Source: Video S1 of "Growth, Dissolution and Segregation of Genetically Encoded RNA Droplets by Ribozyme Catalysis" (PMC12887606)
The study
The authors make cell-free droplets from four-arm RNA nanostars transcribed from a DNA template, some carrying a ribozyme target site, and test how ribozymes affect them. To follow individual droplets while reagents are flushed in, they print rectangular hydrogel cages with small side inlets around them by targeted photopolymerization.

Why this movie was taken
Probably to test the caging method over a long recording. The droplets are DrA-HPRz (nanostar with a hairpin ribozyme target site). Red is malachite green dye bound to the malachite green aptamer in the RNA (excitation 640 nm), overlaid on grey brightfield, which shows the cage. Any solution added is not certain. Single confocal view, 90 frames; the printed clock runs 00:00 to 14:50 (hh:mm), about 10 min per frame, although the Video S1 legend gives 15 min intervals. Scale bar 50 µm.

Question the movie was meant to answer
What happens over many hours to the position, size and shape of a droplet inside a cage, and to droplets outside it?

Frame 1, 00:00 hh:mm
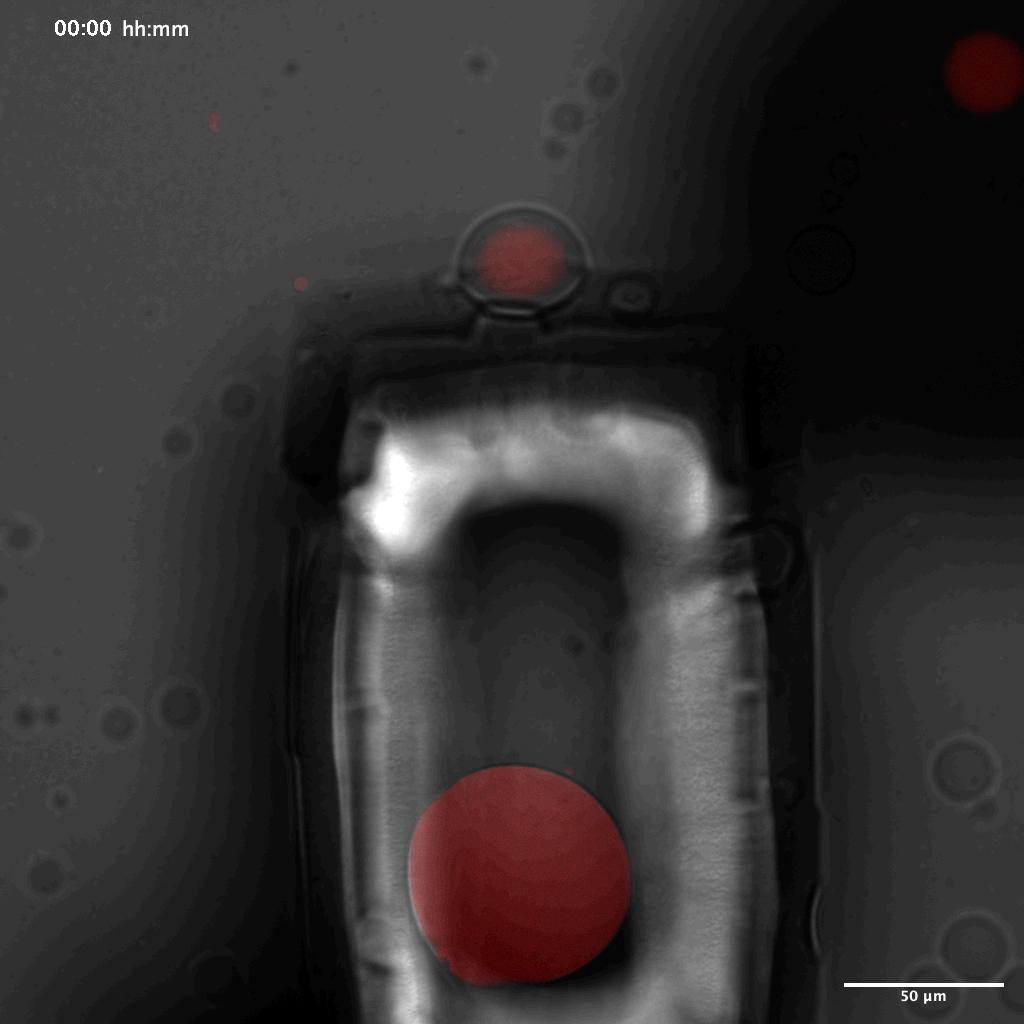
The system is a cell-free RNA condensate. RNA transcribed from a DNA template folds into four-arm nanostars, which in designs of this kind bind one another through kissing loops (PMC11289419). Because these bonds break and re-form, the network can flow, and surface tension rounds it into droplets that fuse on contact. Each nanostar here also carries a hairpin ribozyme target site, where cutting could separate arms and weaken the network. Malachite green fluoresces when held by its aptamer, so its signal reports where the folded RNA is concentrated.

At the start, one droplet nearly 70 µm across lies inside the hydrogel cage, near one end. Its nearly circular outline and even malachite green signal suggest a single, well-mixed RNA phase, with slight flattening where it probably meets the gel. Smaller droplets lie free outside, including one seated against the cage's outer end wall, whose fluorescent disc is narrower than its brightfield outline, probably because the optical section misses its widest plane. Other round bodies show no dye signal and may be droplets out of focus.

The recording is probably the replicate in which a transcription mix carrying the hairpin ribozyme template is added, not the plain caging test: that test is a separate movie with its own 22 h clock. If so, the mix should make new nanostars and the ribozyme that cuts them, while the cage holds one droplet in view.

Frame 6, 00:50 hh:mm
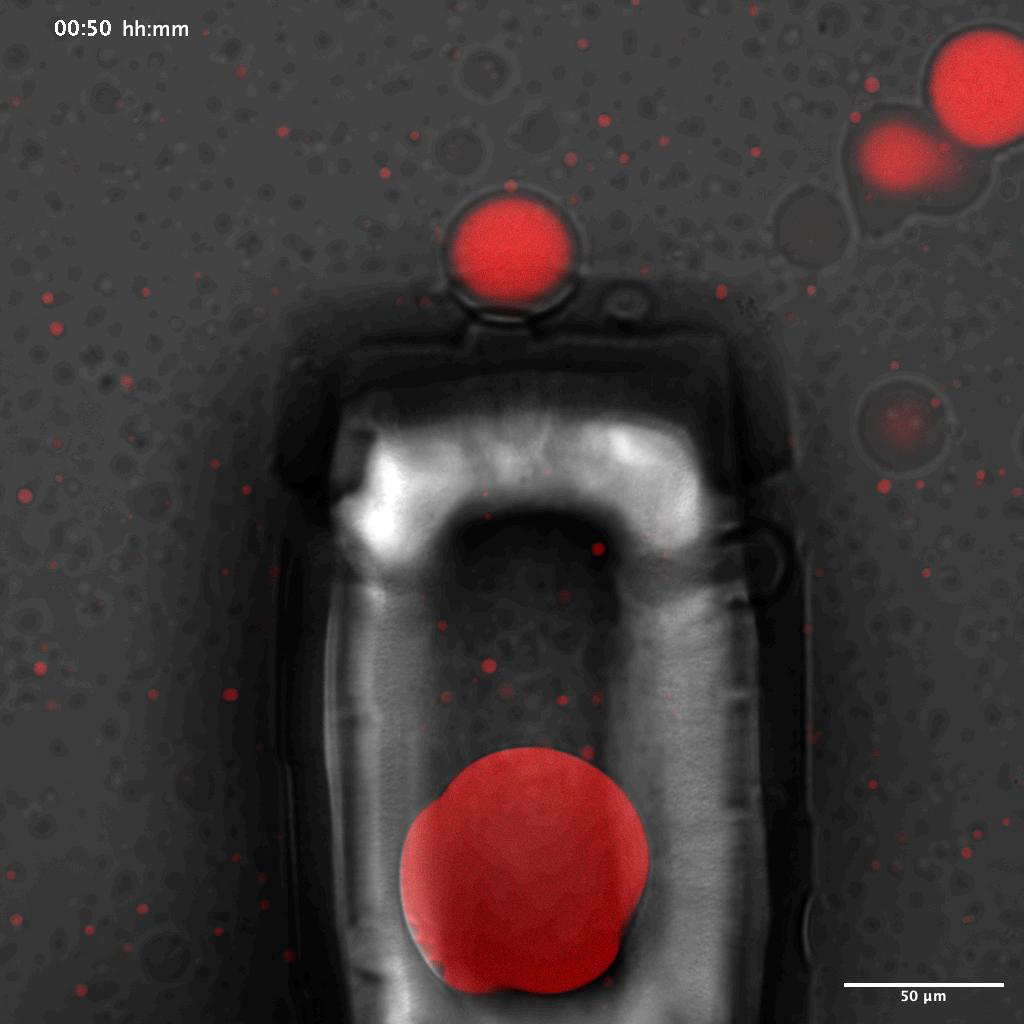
New nanostar RNA is probably condensing into both old and new droplets. Tiny malachite green-positive droplets go from almost none to dozens within 20 minutes, outside and inside the cage, while the caged droplet brightens and widens steadily from about 68 to 77 µm. Transcription in the added mix would explain this: RNA rises past its solubility limit, nucleates small condensates and feeds existing ones. Dye uptake probably adds to the brightening, because in the paper's caging control droplets also brighten at once, but there the caged droplet widens by only about 1 µm and no such burst of tiny droplets appears. Growth is therefore the better sign of new RNA.

The caged droplet keeps its place but becomes lobed, with notches where it meets the gel. One flank and the base stay on their starting outline while the other flank bulges outward. Surface tension should smooth the notches away in a freely flowing droplet, so the gel is probably constraining its growth. Outside, two droplets drift tens of micrometres in the same direction, suggesting slow flow, and a cluster away from the cage develops one continuous outline, probably by fusion. The end-wall droplet stays put; its fluorescent disc widens within a nearly unchanged outline, so a focal shift may exaggerate its growth.

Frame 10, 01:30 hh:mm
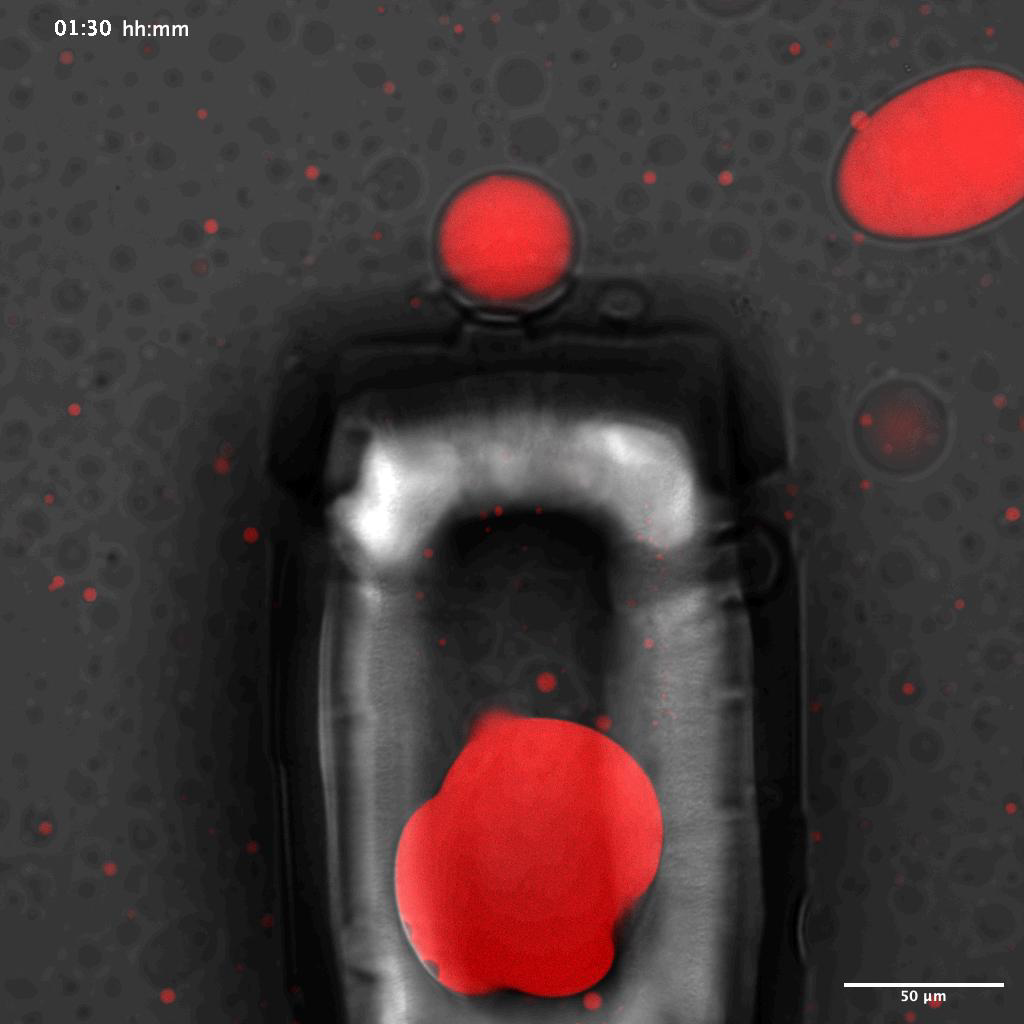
The RNA network outside is behaving as a viscous liquid. At least three neighbouring droplets join: the dye-bright pair bridges by 01:00, a nearly dye-free body connects by 01:10, and the merged mass relaxes to a smooth ellipse by 01:30. Surface tension drives this, slowed by nanostars having to break and re-form bonds to move. That body's absorption supports the idea that dye-poor bodies are RNA droplets mostly outside the optical section.

The caged droplet keeps gaining malachite green signal and widens to about 84 µm, consistent with continued RNA supply. Its notch beside the gel deepens while fluid of the same kind outside smooths out, strengthening the case for confinement by the gel. The new bulge toward the open chamber appears where a faint small droplet had approached, so fusion is likely, possibly incomplete. The end-wall droplet's brightfield outline now expands too, mainly away from the wall, so its growth is not only a focal effect.

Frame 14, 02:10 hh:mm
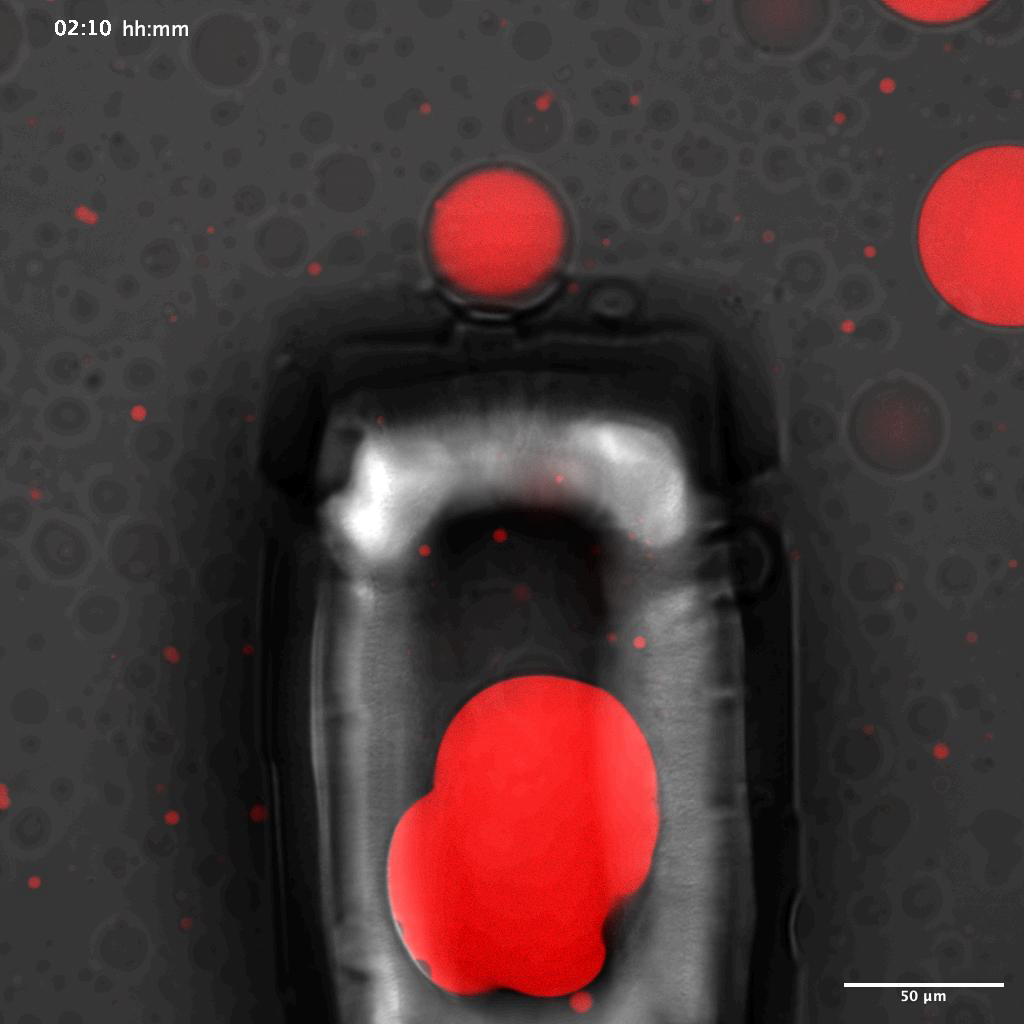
The caged droplet is still growing, but now almost entirely along the cage into the open chamber: its length rises from about 88 to 100 µm while its width stays near 84 µm. Gel on both sides probably blocks widening, so added RNA moves toward the free end. Its malachite green signal keeps rising, consistent with continued RNA supply, though more dye binding could contribute. The small bulge at that end blends into a smooth dome by 02:00, which supports completed fusion. The side notches persist, so the droplet is fluid where free and held where it meets gel.

Outside, the merged droplet relaxes from an ellipse to nearly a circle, about 57 µm across, while drifting roughly 35 µm. Rounding over tens of minutes fits slow, viscous flow driven by surface tension. The end-wall droplet stays put and grows only slightly. Dye-poor rounded bodies in the background look larger, probably RNA droplets coarsening out of focus.

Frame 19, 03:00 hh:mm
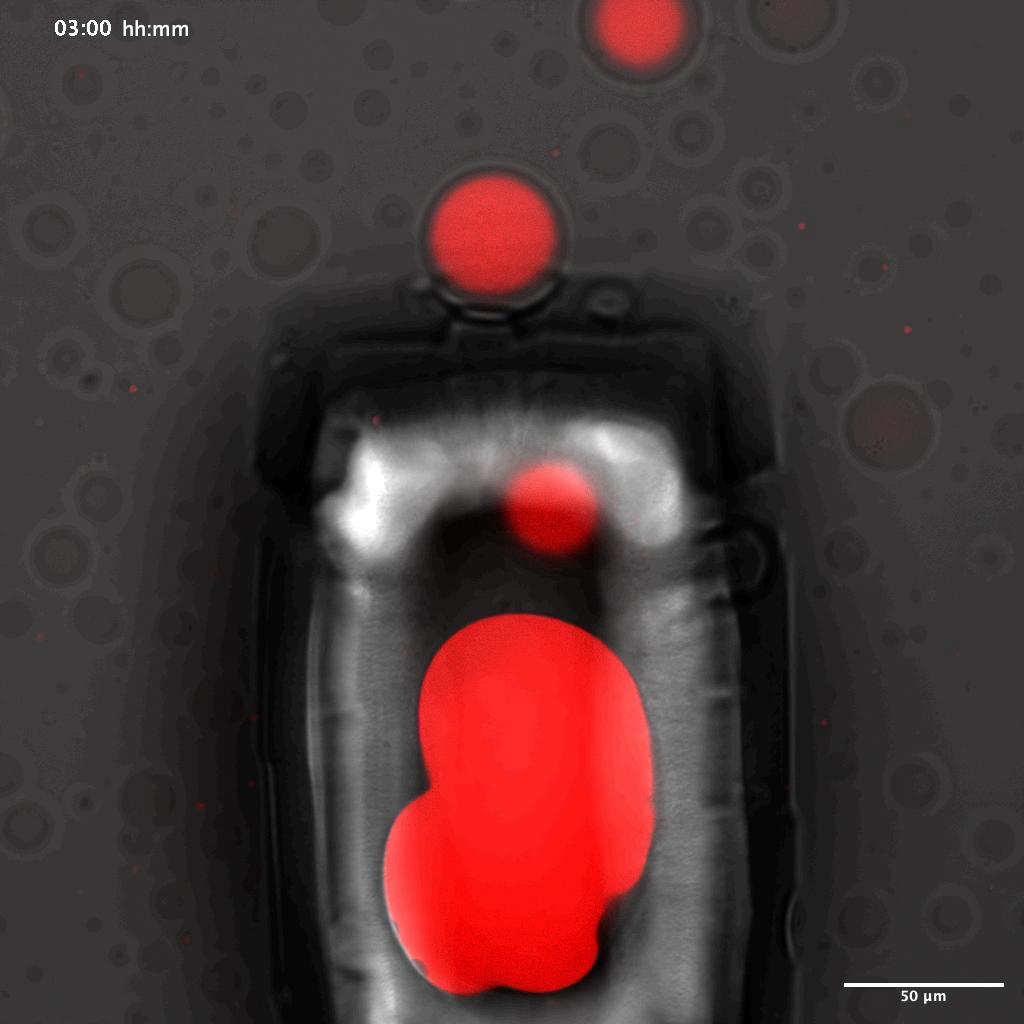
The caged droplet is now growing partly by swallowing a neighbour. A blurred, dye-positive body gathers beside its free end from about 02:20 and overlaps its shoulder at 02:40. By 02:50 the two share one outline, and surface tension has rounded the shoulder by 03:00. This looks like fusion with a droplet that lay mostly outside the optical section, so supply of dissolved RNA is not the only source of growth. The free end also advances steadily before this contact, so smaller unseen fusions or continued RNA uptake probably contribute. Length rises from about 100 to 119 µm, width stays near 84 µm, and the base and notches hold, again fitting confinement by gel.

At the chamber's far end, a faint haze becomes a second droplet about 29 µm across, by growing, moving into the section, or both.

Outside, the merged droplet drifts out of view while the caged one stays. Tiny dye-positive droplets become scarce and the dye-poor bodies fewer and larger, suggesting coarsening now outpaces nucleation.

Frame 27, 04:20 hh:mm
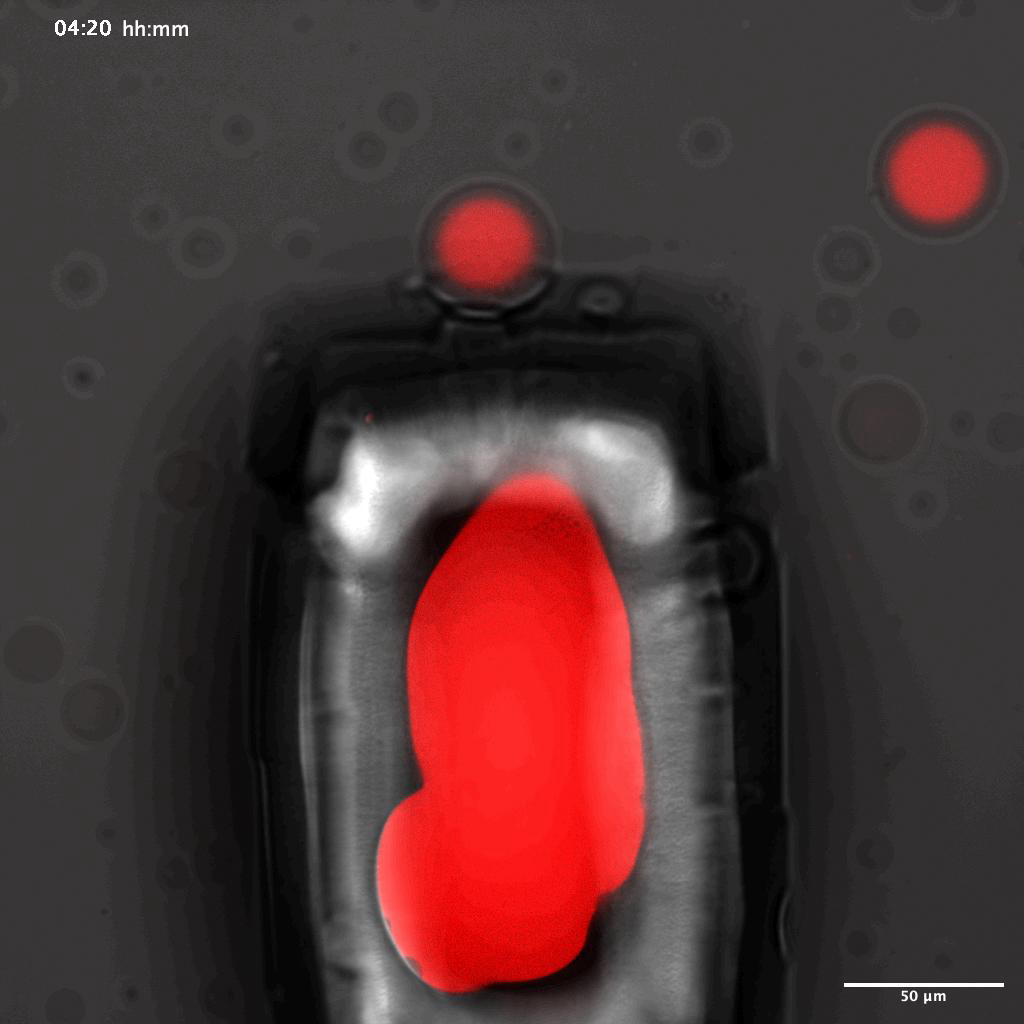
The caged droplet makes its largest fusion so far, joining the second droplet at the chamber's far end. Before contact, its free end advances steadily, lengthening the droplet from about 119 to 132 µm by 03:50 with no visible merger, so continued RNA uptake or fusions out of focus probably feed it. The smaller droplet also grows slightly; at 03:30 it has a point facing its neighbour that is gone ten minutes later, probably from absorbing the small droplet that lay between the two at 03:20.

The two still show separate outlines at 04:00. By 04:10 a broad neck joins them, and by 04:20 it has filled into a tapered tip, making the body about 162 µm long but still about 84 µm wide. Surface tension drives this viscous flow. Faint dark specks seem to be present inside the second droplet from about 03:40, before contact. The main side notch persists, but the base has smoothed, so its lobes were not all firmly held by gel.

Outside, a free droplet drifts about 100 µm. The end-wall droplet's fluorescent disc narrows within an almost unchanged outline, suggesting a changed optical section, though early RNA loss near its edge is possible. Tiny dye-positive droplets have nearly vanished.

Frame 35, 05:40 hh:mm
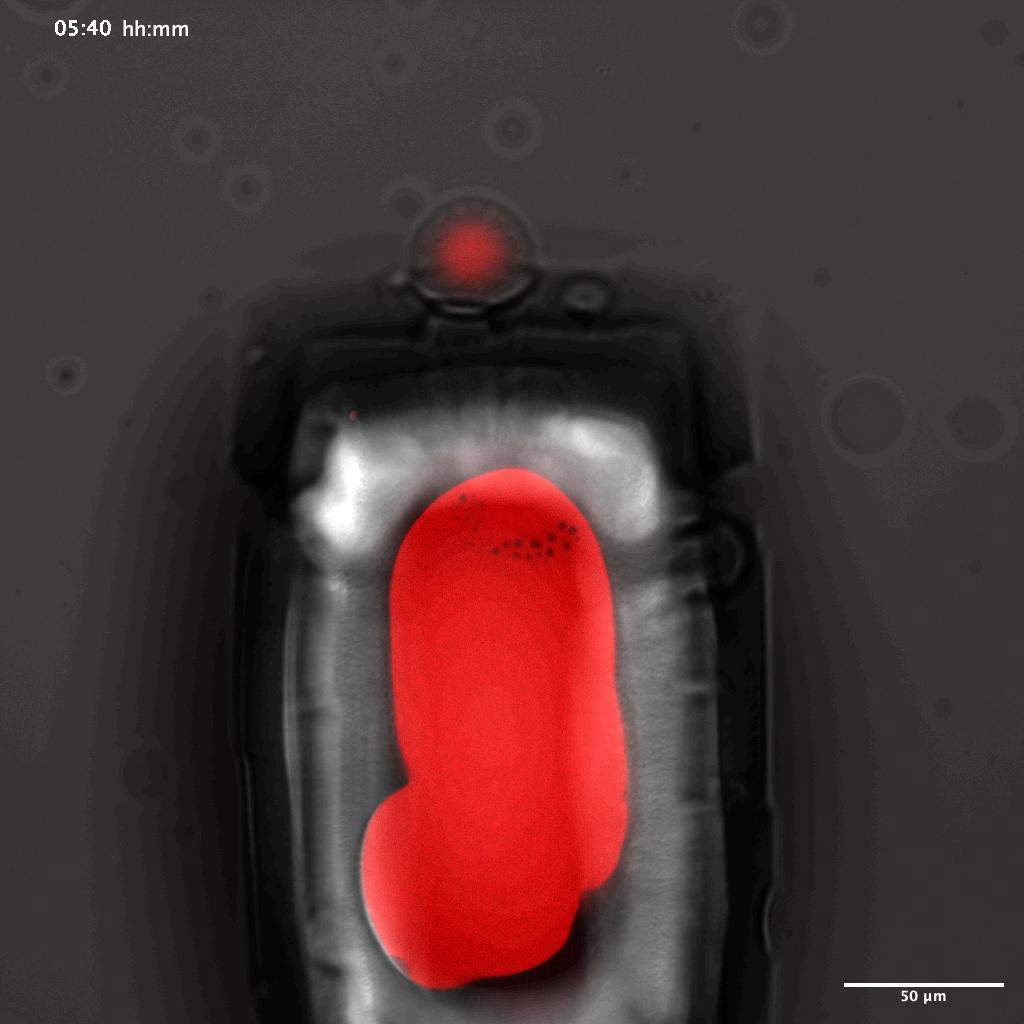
The caged condensate passes its peak: it finishes relaxing from the big fusion, growth stops, and RNA-poor pockets open inside it. Surface tension fills out the tapered tip into a blunt dome by about 05:00, pulling RNA into the shoulder. The sectioned area is greatest at about 05:00 to 05:10 and then slips back, leaving length near 163 µm and width near 84 µm. The side notch persists, again fitting support by gel.

The pockets sharpen from faint specks at 04:20 into a cluster of bodies about 4 µm across, with a second cluster from about 05:10. They are probably vacuoles of dilute solution. Small round bodies also line the rim of the end-wall droplet by 05:40, although it took no part in the fusion, so trapped solution is not a sufficient explanation. DNA nanostar droplets cut by a restriction enzyme develop such vacuoles as they shrink (PMC10275875), and the paper's other droplets with this target site do so when the hairpin ribozyme is present, whereas its caging control shows none. Ribozyme cutting overtaking synthesis is therefore the likelier cause, though nothing here reports cleavage directly.

Malachite green signal falls modestly in the caged droplet and strongly in the end-wall droplet, whose disc shrinks, with focal drift perhaps exaggerating this. Meanwhile a faint signal rises in the surrounding solution, as released, dye-bound RNA would give. The free droplet drifts out of view.

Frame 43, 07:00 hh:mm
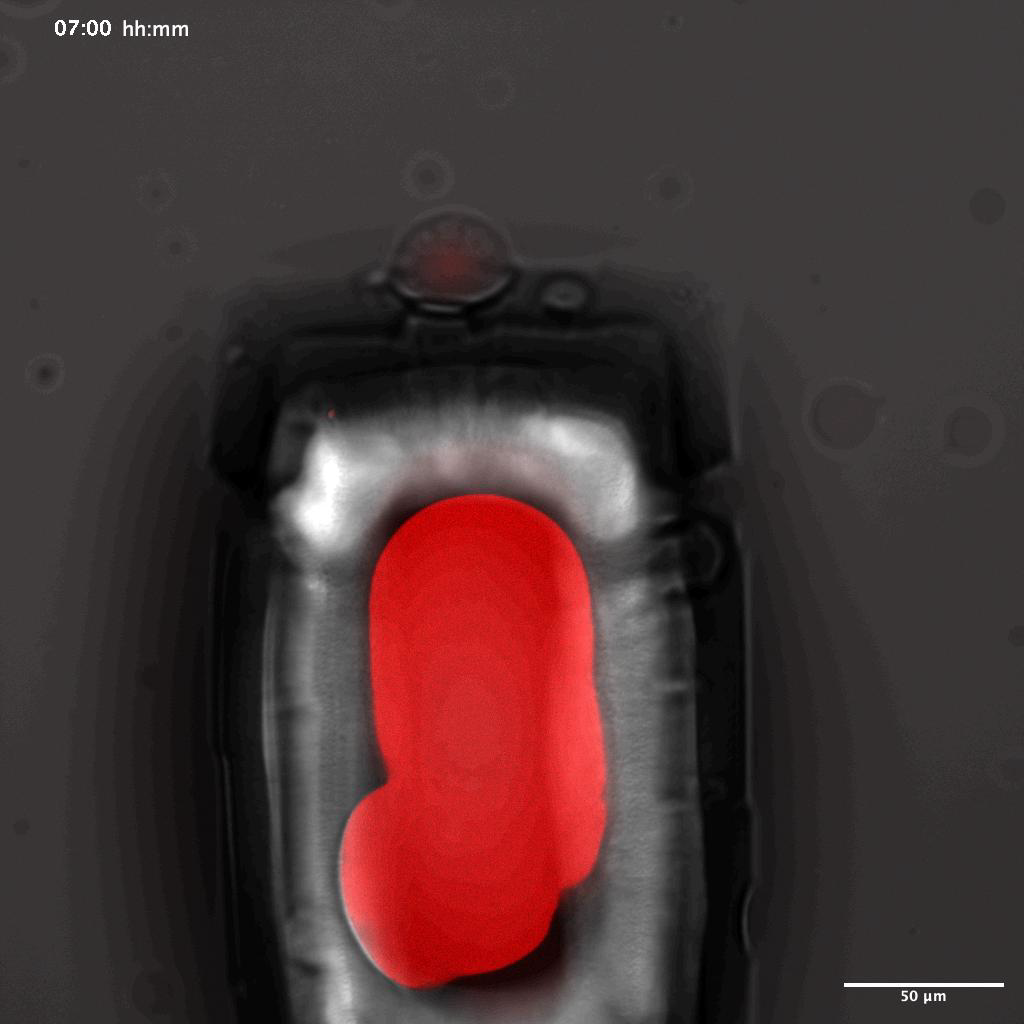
The caged condensate is rounding under surface tension and probably starting to lose RNA. Its free tip draws back about 8 µm, mostly by 06:20, then slows as its shoulders fill into a broader dome. Length falls to about 155 µm while maximum width stays near 84 µm. Redistribution explains part of this, but the sectioned area also drops by about 4%, so some RNA is leaving the plane. The fluid beyond the tip and at the base takes on a faint malachite green haze, stronger than outside the cage. Released RNA collecting in the chamber could produce it, though blurred light from RNA out of section could contribute. The notch and lower body hold, again fitting gel support.

The dark pockets gather into one cluster near the tip by 06:10, with some enlarging, then fade and are gone by 06:30. Vacuoles in enzyme-cut DNA nanostar droplets come and go by bursting at the surface (PMC10275875), so these may have vented, or floated out of section. Their loss therefore does not argue against continuing network cleavage.

The end-wall droplet dims and its dome flattens from about 41 to 37 µm wide, so focal drift alone no longer explains its decline. Round bodies beneath its outline enlarge as it does so, which suggests that it too is forming vacuoles while it dissolves. Malachite green signal also falls in the caged droplet, where dye loss or bleaching could contribute.

